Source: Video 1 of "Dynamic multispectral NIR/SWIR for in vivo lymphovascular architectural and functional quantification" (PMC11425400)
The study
The authors image lymphatic vessels through the skin of living, isoflurane-anaesthetised adult rats (immunocompromised IL2Rγ-mutant salt-sensitive strain). They compare near-infrared with shortwave-infrared (SWIR) fluorescence, and the dye indocyanine green (ICG) with silver sulfide quantum dots, for measuring lymphatic structure and function.

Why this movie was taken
It is the SWIR ICG recording, cited with the images of hindlimb and lower abdominal lymphatics. The rat lies on its back. ICG (20 µL, 50 to 100 µM) was injected into the skin of the hind footpad. There is one greyscale panel; brighter means more ICG fluorescence, with an intensity bar (arbitrary units) at right. The matching figure used 808 nm excitation and a 980 nm long-pass filter; that these apply to the movie is likely but not stated. The printed clock runs from about 0.14 to 144.4 s. No scale bar or time since injection is given, and many frames may be duplicates.

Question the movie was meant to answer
How does ICG signal in the lymphatic vessels behave over time, and where does it change, if at all?

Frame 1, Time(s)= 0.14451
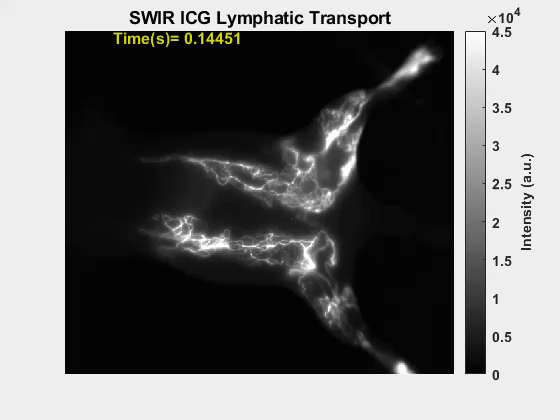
The system is the superficial lymphatic drainage of both hindlimbs, carrying fluid from the paws toward the lower abdomen. Normally, interstitial fluid enters blind-ended initial lymphatics through flap-like junctions between endothelial cells and passes through pre-collectors into collecting vessels. There, one-way valves and contractions of lymphatic muscle push it toward lymph nodes, helped by tissue pressure and movement. ICG binds albumin and travels with lymph, so its fluorescence reports where labelled lymph is, but brightness also depends on depth, dye concentration and scatter. The recording can test whether that signal pulses, advances or stays steady. Isoflurane may dampen pumping.

Dye has already filled much of the route before the clock starts. It is bright at both distal limbs, consistent with footpad depots, and continues up each leg onto the lower trunk, leaving the midline nearly dark. Much of it occupies branching, looping meshes rather than one straight collector, probably dermal capillaries and pre-collectors filled alongside deeper vessels. Injection pressure or reflux could contribute, but a single frame cannot distinguish them. The two sides differ: one mesh converges on a thin strand running headward, while the other has a looped tuft at its headward end. Flow and contraction cannot yet be judged.

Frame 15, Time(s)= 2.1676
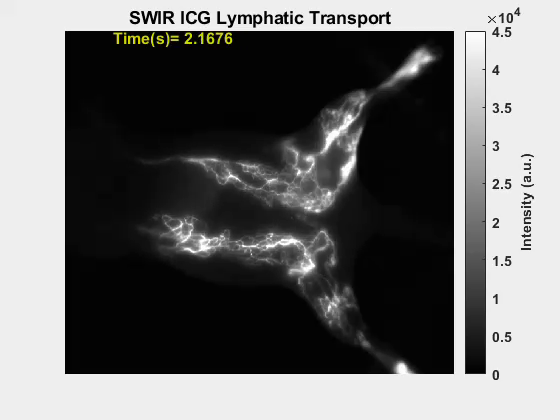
The lymphatics of one limb are moving a discrete packet of labelled lymph headward, so transport here is pulsatile, not a uniform stream. At the start ICG is concentrated in the vessel at the groin bend. By about 1.3 s the signal has extended around the arch onto the trunk, and by 2.2 s it lies farther along that arch while the groin segment behind it has dimmed. This order fits a contraction emptying one valve-bounded segment into the next, although wall narrowing and valves are not resolved, and external squeezing could also shift fluid. Farther headward on the same side, a bright trunk segment also dims and thins into separate strands, probably as its dye moves on.

The other side is transporting too, along two parallel channels. One patch of dye advances headward in a mesh branch, while a second runs ahead of it in the vessel along the mesh's outer edge and nears the point where the two converge. Both distal depots stay steady, arguing against a global illumination change. Both networks therefore behave, at least in part, like pumping collectors rather than passive dermal capillaries.

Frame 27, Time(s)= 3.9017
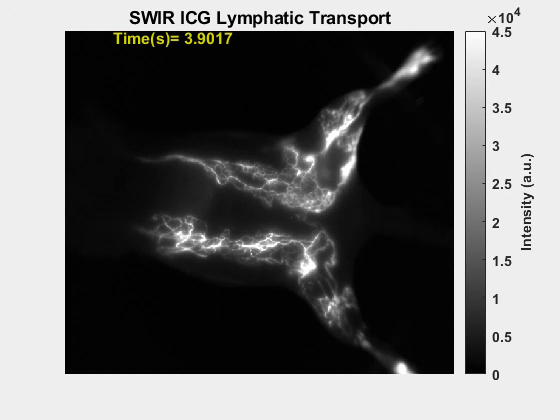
The pumping limb is handing its packet on and reloading behind it. The labelled lymph that lay along the trunk arch at 2.2 s moves into the branching mid-trunk segment by about 3 s, leaving the arch as a thin line. From roughly 3 s the groin segment brightens again and is broad and bright by 3.9 s. Emptying then refilling fits a collector relaxing after contraction and drawing lymph from the limb, with valves probably limiting backflow. One near-complete cycle in about 4 s is too little to give a rate, and outside compression remains possible.

The opposite side delivers its two packets one after the other. The packet in the outer-edge vessel reaches the convergence point by about 3 s, then that point dims as the thin headward strand brightens. The packet in the mesh branch is still rounding the last bends short of the convergence at 3.5 to 3.9 s. The strand is therefore a working outflow, and at least two channels feed it. The mesh around them changes little, so dye probably moves through selected channels while their neighbours hold a slower reservoir.

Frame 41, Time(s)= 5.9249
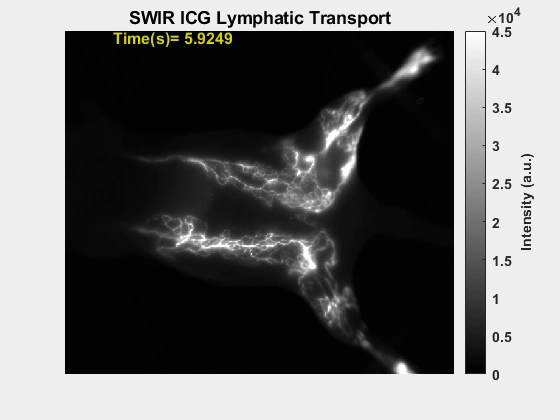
The pumping limb is starting a second stroke, so its transport now looks rhythmic rather than a single push. The groin segment stays full until about 4.8 s. By 5.3 s its signal stretches headward into the arch, and at 5.9 s the vessel's lower part is narrower, about 5 s after the first packet made the same move. Meanwhile the earlier packet has moved on: the patchy mid-trunk signal becomes a nearly continuous straight line. Part of the looped tuft dims while a thin strand leading headward from it brightens. That side therefore also has an outflow path, probably a collector running beneath or through the mesh, with the loops as side channels.

On the opposite side, the convergence point brightens again by about 5.3 s as the strand ahead of it fades. This is the mesh-branch packet arriving 2 to 3 s after the outer-edge one, so the short gap reflects two channels of different transit time rather than two quick strokes of one vessel. The two limbs do not move in step, which fits local lymphatic pacemaking better than one shared squeeze such as breathing, though two cycles are few.

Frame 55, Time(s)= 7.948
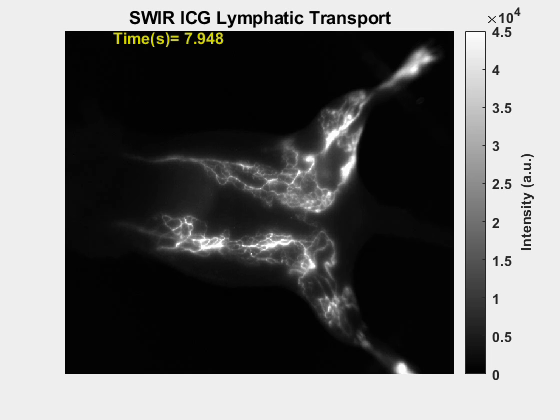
The pumping limb completes its second stroke: the groin collector empties between about 5.2 and 7 s and sends its labelled lymph around the arch. By 7.9 s that packet occupies the first trunk stretch, with only a small bright remnant at the groin. The packet passes the arch and mid-trunk about 5.2 s after the first one did and at nearly the same speed, so the second stroke is not held back by lymph ahead of it. A second feeder contributes: a bright patch climbs the loop vessel beside the groin and reaches its junction with the arch by 6.5 to 7 s, joining this packet. The earlier line of dye has broken up: lymph brightens just before the looped tuft while the stretch behind it dims. Two packets are now in transit along one route, as expected if successive valve-bounded segments fill and empty in turn, with valves inferred.

On the opposite side, lymph stays concentrated near the convergence until about 7 s, then clears as the outflow strand's signal reaches farther headward. A branch near the thigh also brightens and starts moving dye into the mesh. Much of the mesh and both depots remain steady, supporting preferred channels through a slower reservoir.

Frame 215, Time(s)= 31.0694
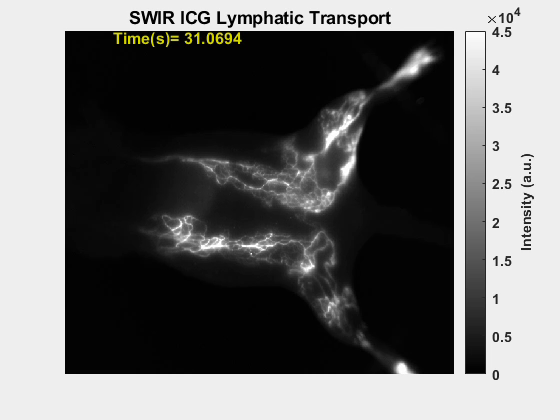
The pumping limb is still delivering labelled lymph in discrete strokes after about 23 s, so the early ejections belonged to sustained rhythmic transport. One stroke shows the handover: the groin collector refills by about 24.4 s, its signal spreads into the arch by 26 to 27 s, and by 28 to 29 s the lymph lines the arch and the groin has dimmed. Meanwhile the packet ahead passes from the stretch before the looped tuft into the tuft's base and then its loops by 30 to 31 s, so part of the tuft probably lies in the main flow. Since 8 s the packets have followed each other about 7 to 7.5 s apart. The 5 s gap between the first two strokes was therefore the exception, and the rhythm then held steady. The loop vessel beside the groin carries its own packet up to the arch junction between about 28 and 32 s, so the arch has two inlets.

On the opposite side, another packet runs through the branches and reaches the convergence around 29 to 31 s, continuing its own transport. The mesh keeps its layout and the depots stay bright, so the pumping moves lymph without visibly exhausting its supply.

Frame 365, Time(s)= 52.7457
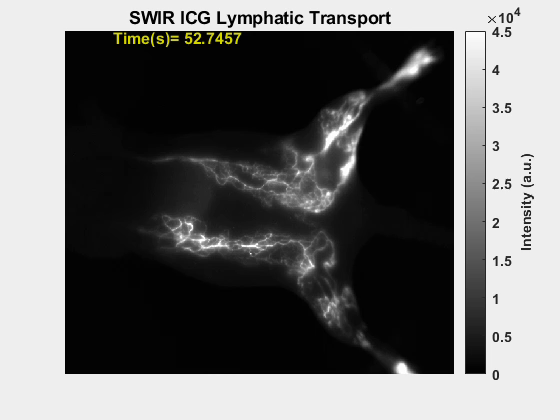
The lymphatic collectors are still pumping at about 50 s, along the same routes as at 31 s, so transport is sustained without visible remodelling. In the stronger limb, the groin vessel holds lymph at about 45 s, sends it up the arch from 47 to 49 s, and dims as that packet reaches the trunk near 50 s. By 52.7 s the packet lies mid-trunk and the groin is partly reloaded. The last three gaps between packets were about 8, 6 and 7.5 s, so the pace varies from stroke to stroke without a clear slowing. The packet ahead enters the base of the tuft and then its loops, strengthening the idea that they carry flow.

Opposite, a packet sets off at about 43 s where the thigh branch meets the mesh, and splits between the outer-edge vessel and the mesh branch. Both parts reach the convergence near 50 s and brighten the outflow strand. As the packet leaves headward, a brief dimming of up to a third spreads the other way, back along the thigh branch, over about 2 s before it refills. That fits a contraction starting at the fork and spreading in both directions, though suction as the vessel empties forward could look similar. The mesh and depots remain labelled, consistent with a slower reservoir.

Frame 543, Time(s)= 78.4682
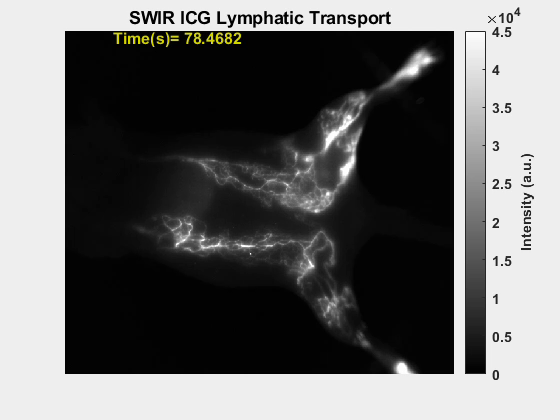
The lymphatics of both limbs are still pumping about 25 s later, through the same channels and with both depots bright, so the system looks close to a steady working state. In the stronger limb, the groin vessel holds its lymph until about 72 to 73 s. The packet then lights the arch by 74 to 75 s and is mid-trunk by 77.6 s, while the groin vessel only partly dims and is reloading by the end. The preceding packet passed mid-trunk about 8 s earlier, after one longer gap of 9 to 10 s near 60 to 69 s. The spacing is thus a little longer than around 20 to 30 s but still within ordinary stroke-to-stroke variation.

That earlier packet peaks just before the tuft at about 72 s, then falls within about a second as the tuft's base begins to brighten. The base fills further until 78 s while the loops beyond it stay unchanged, so it seems to store the packet until its own next stroke. Opposite, a packet again takes about 5 s to follow one mesh branch to the convergence, supporting a stable preferred pathway.

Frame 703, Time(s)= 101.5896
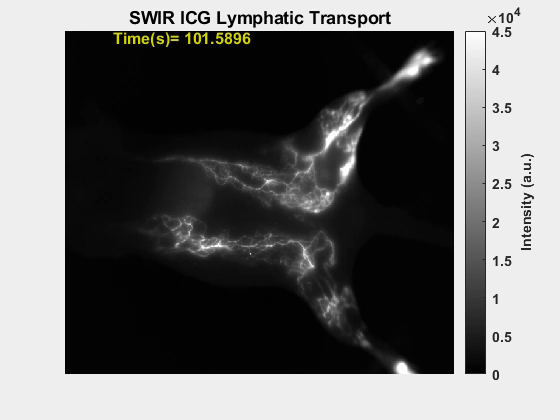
The stronger limb's collectors are still pumping after 100 s, with packets spaced within the range seen before rather than progressively farther apart. Gaps at the arch in this stretch alternate between about 5 and 8 s. The groin vessel is loaded at about 94 s. Its packet lights the arch by 96 to 97 s, crosses mid-trunk from 98 to 100 s and gathers just before the tuft by 101.6 s. The preceding packet held that same position at about 94 to 95 s, roughly 7 s earlier. The groin dims only partly and is extending into the arch again, which suggests incomplete ejection followed by quick refilling from the limb. In the tuft, the base empties between 93 and 95 s as the loops brighten, and the far ring follows by 97 s. The loops are thus filled from lymph already waiting in the base while the next packet gathers behind it, a segment-by-segment handover.

Opposite, one packet reaches the convergence by about 97 s. Another sets off where the thigh branch joins the mesh near 99 s and moves headward, supporting that branch as a feeder. Routes and depots look unchanged, so ICG supply is not visibly limiting.

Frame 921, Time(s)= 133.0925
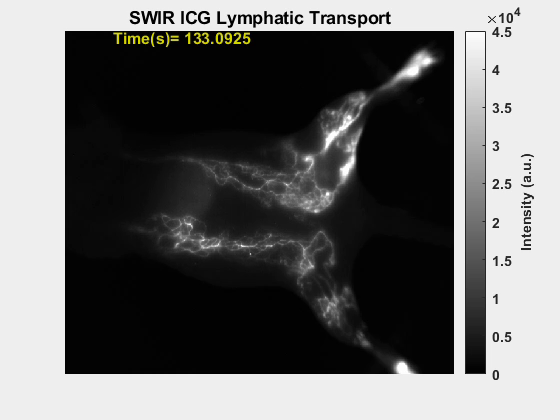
The lymphatics of both limbs are still pumping after 130 s, but the stronger limb's rhythm has become irregular. Two packets enter the arch only about 4 to 5 s apart, at 105 and 110 s, and the second slows and stalls short of the tuft from about 113 s. Lymph waiting in that stretch is cleared into the tuft at 117 to 119 s. After a gap of 11 to 12 s, another close pair follows at about 121 and 126 s. The first of these reaches the tuft loops around 129 to 130 s, while the second crosses slowly and leaves a short bright segment lingering mid-trunk from 130 to 133 s. The groin vessel brightens only modestly near 127 s and sends no clear packet into the arch over the next 6 s. Weaker filling or contraction could explain this, but so could a change in which vessel starts the stroke: the last packet leaves from the junction above the groin. A brief dimming then runs tailward down the loop feeder from that junction, against the direction of flow, until it meets an oncoming packet near 130 s.

Opposite, a packet passes from mesh branch to convergence, crosses into the outflow strand by 129 s and fades. The thigh feeder then brightens and loads the next. Routes and depots are unchanged, so gross loss of dye supply is unlikely.

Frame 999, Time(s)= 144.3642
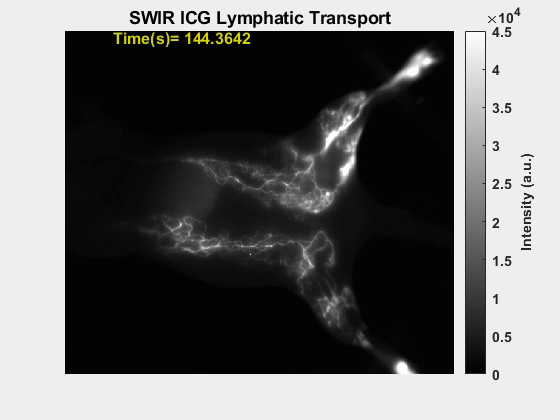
The stronger limb's collectors are still delivering discrete packets as the recording ends, so the quiet spell before 133 s was a delay rather than failing pumping. The groin vessel is loaded at about 136.5 s while labelled lymph already lies on the first trunk stretch, because this packet set off from the junction above the groin near 135 s. It crosses mid-trunk from about 138 to 139.5 s, gathers before the tuft by 140.6 s, lights its nearer loops at 141.5 to 142 s, then the farther ones by 143.5 to 144 s. The preceding packet took the same order through the tuft, so these loops carry through-flow rather than acting only as side channels. The groin's own load largely stays in place to the end. Mid-trunk passages about 10 to 11 s apart point to irregular pacing, possibly from variable filling or anaesthesia.

Opposite, lymph arrives by both the mesh branch and the outer-edge vessel and reaches the convergence at about 138 to 140 s. There it stops: the start of the outflow strand brightens only slightly and no packet moves along it before the end, although a new patch appears in the branch. Delivery to the convergence and onward ejection are therefore separate steps. Depots and routes persist, so ICG keeps being redistributed by local pumping without clearing.

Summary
The hindlimb lymphatics carry ICG-labelled lymph from the footpads to the trunk in discrete packets, through collectors lying within or beneath a slower-changing mesh. In the stronger limb, the groin vessel fills, ejects lymph around the arch (1.3 to 2.2 s), then reloads by 3.9 s; a loop vessel beside the groin joins the arch as a second feeder. Packets cross mid-trunk, gather before the tuft and are stored in its base, and later strokes move them on through its loops.

About 19 packets cross the arch in 144 s, on average 7.5 s apart. The first gap is 5 s, most gaps until 80 s are 7 to 9 s, and later ones swing between about 4 and 12 s. Pumping therefore becomes irregular rather than steadily slower. Late packets can stall short of the tuft, so arrivals there thin out more than departures from the groin. The opposite limb launches packets about every 10 s, through an outer-edge vessel and a mesh branch that converge on a headward strand. Routes persist throughout.

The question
The movie answers this clearly for where and how the signal changes, and partly for why. ICG signal pulses and advances headward in the stronger limb's groin, loop, arch, trunk and tuft, and in the other side's two channels, convergence and strand. Beneath the pulses it declines: by about 40% in the stronger limb's groin and trunk and 30% in its tuft, 30% in the other trunk, and only 13 to 23% in the meshes of the groin and thigh. Depot signal does not fall, though it is partly saturated and the feet drift slightly. The clearest frames are 0.14 to 7.9 s (two strokes), 31.1 and 101.6 s (continuing packets), and 136.5 to 144.4 s (a late packet). Breathing, seen as a flicker about every 1.4 s, is too fast to set the packet rhythm. Contraction remains inferred, and intensity alone cannot separate flow from dye concentration.

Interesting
1. As packets leave headward, a brief dimming often runs tailward from the same point, as at 43 s opposite and 126 to 130 s in the loop feeder. This fits contraction waves that spread against the flow while valves keep lymph moving forward; isolated rat mesenteric collectors favour such backward conduction (PMC12148206). I am confident of the dimming, not that walls narrow. Recording vessel diameter at higher magnification would decide.

2. The stronger limb's pacing grows irregular as its signal dims, and some late packets slow. Filling may be falling, pacemaker sites may be shifting between groin and junction, or isoflurane may be acting: in other rats it changed packet frequency or strength depending on sex (PMC13568506). Varying isoflurane dose and re-injecting dye would separate these.

3. A faint, diffuse midline glow, headward between the two networks, rises steadily by about 16% while nearby midline tissue fades, and it flickers with breathing. Growing scatter from the dimming vessels is therefore unlikely. ICG may have reached the blood and begun collecting in the liver, which clears it, or in gut. Longer recording, blood sampling and imaging exposed organs would test it.

4. The dermal-looking mesh stays labelled while neighbouring channels pulse. It could be a slowly exchanging reservoir, reflux, or overfilling by injection pressure. In normal rats the ventral route from groin to axillary nodes filled after ankle, lower-leg or thigh injection, whereas footpad injection filled a dorsal route (PMC8668128), so how dye reached this network is also open. Smaller injection volumes and staining for lymphatic muscle and valves would help.

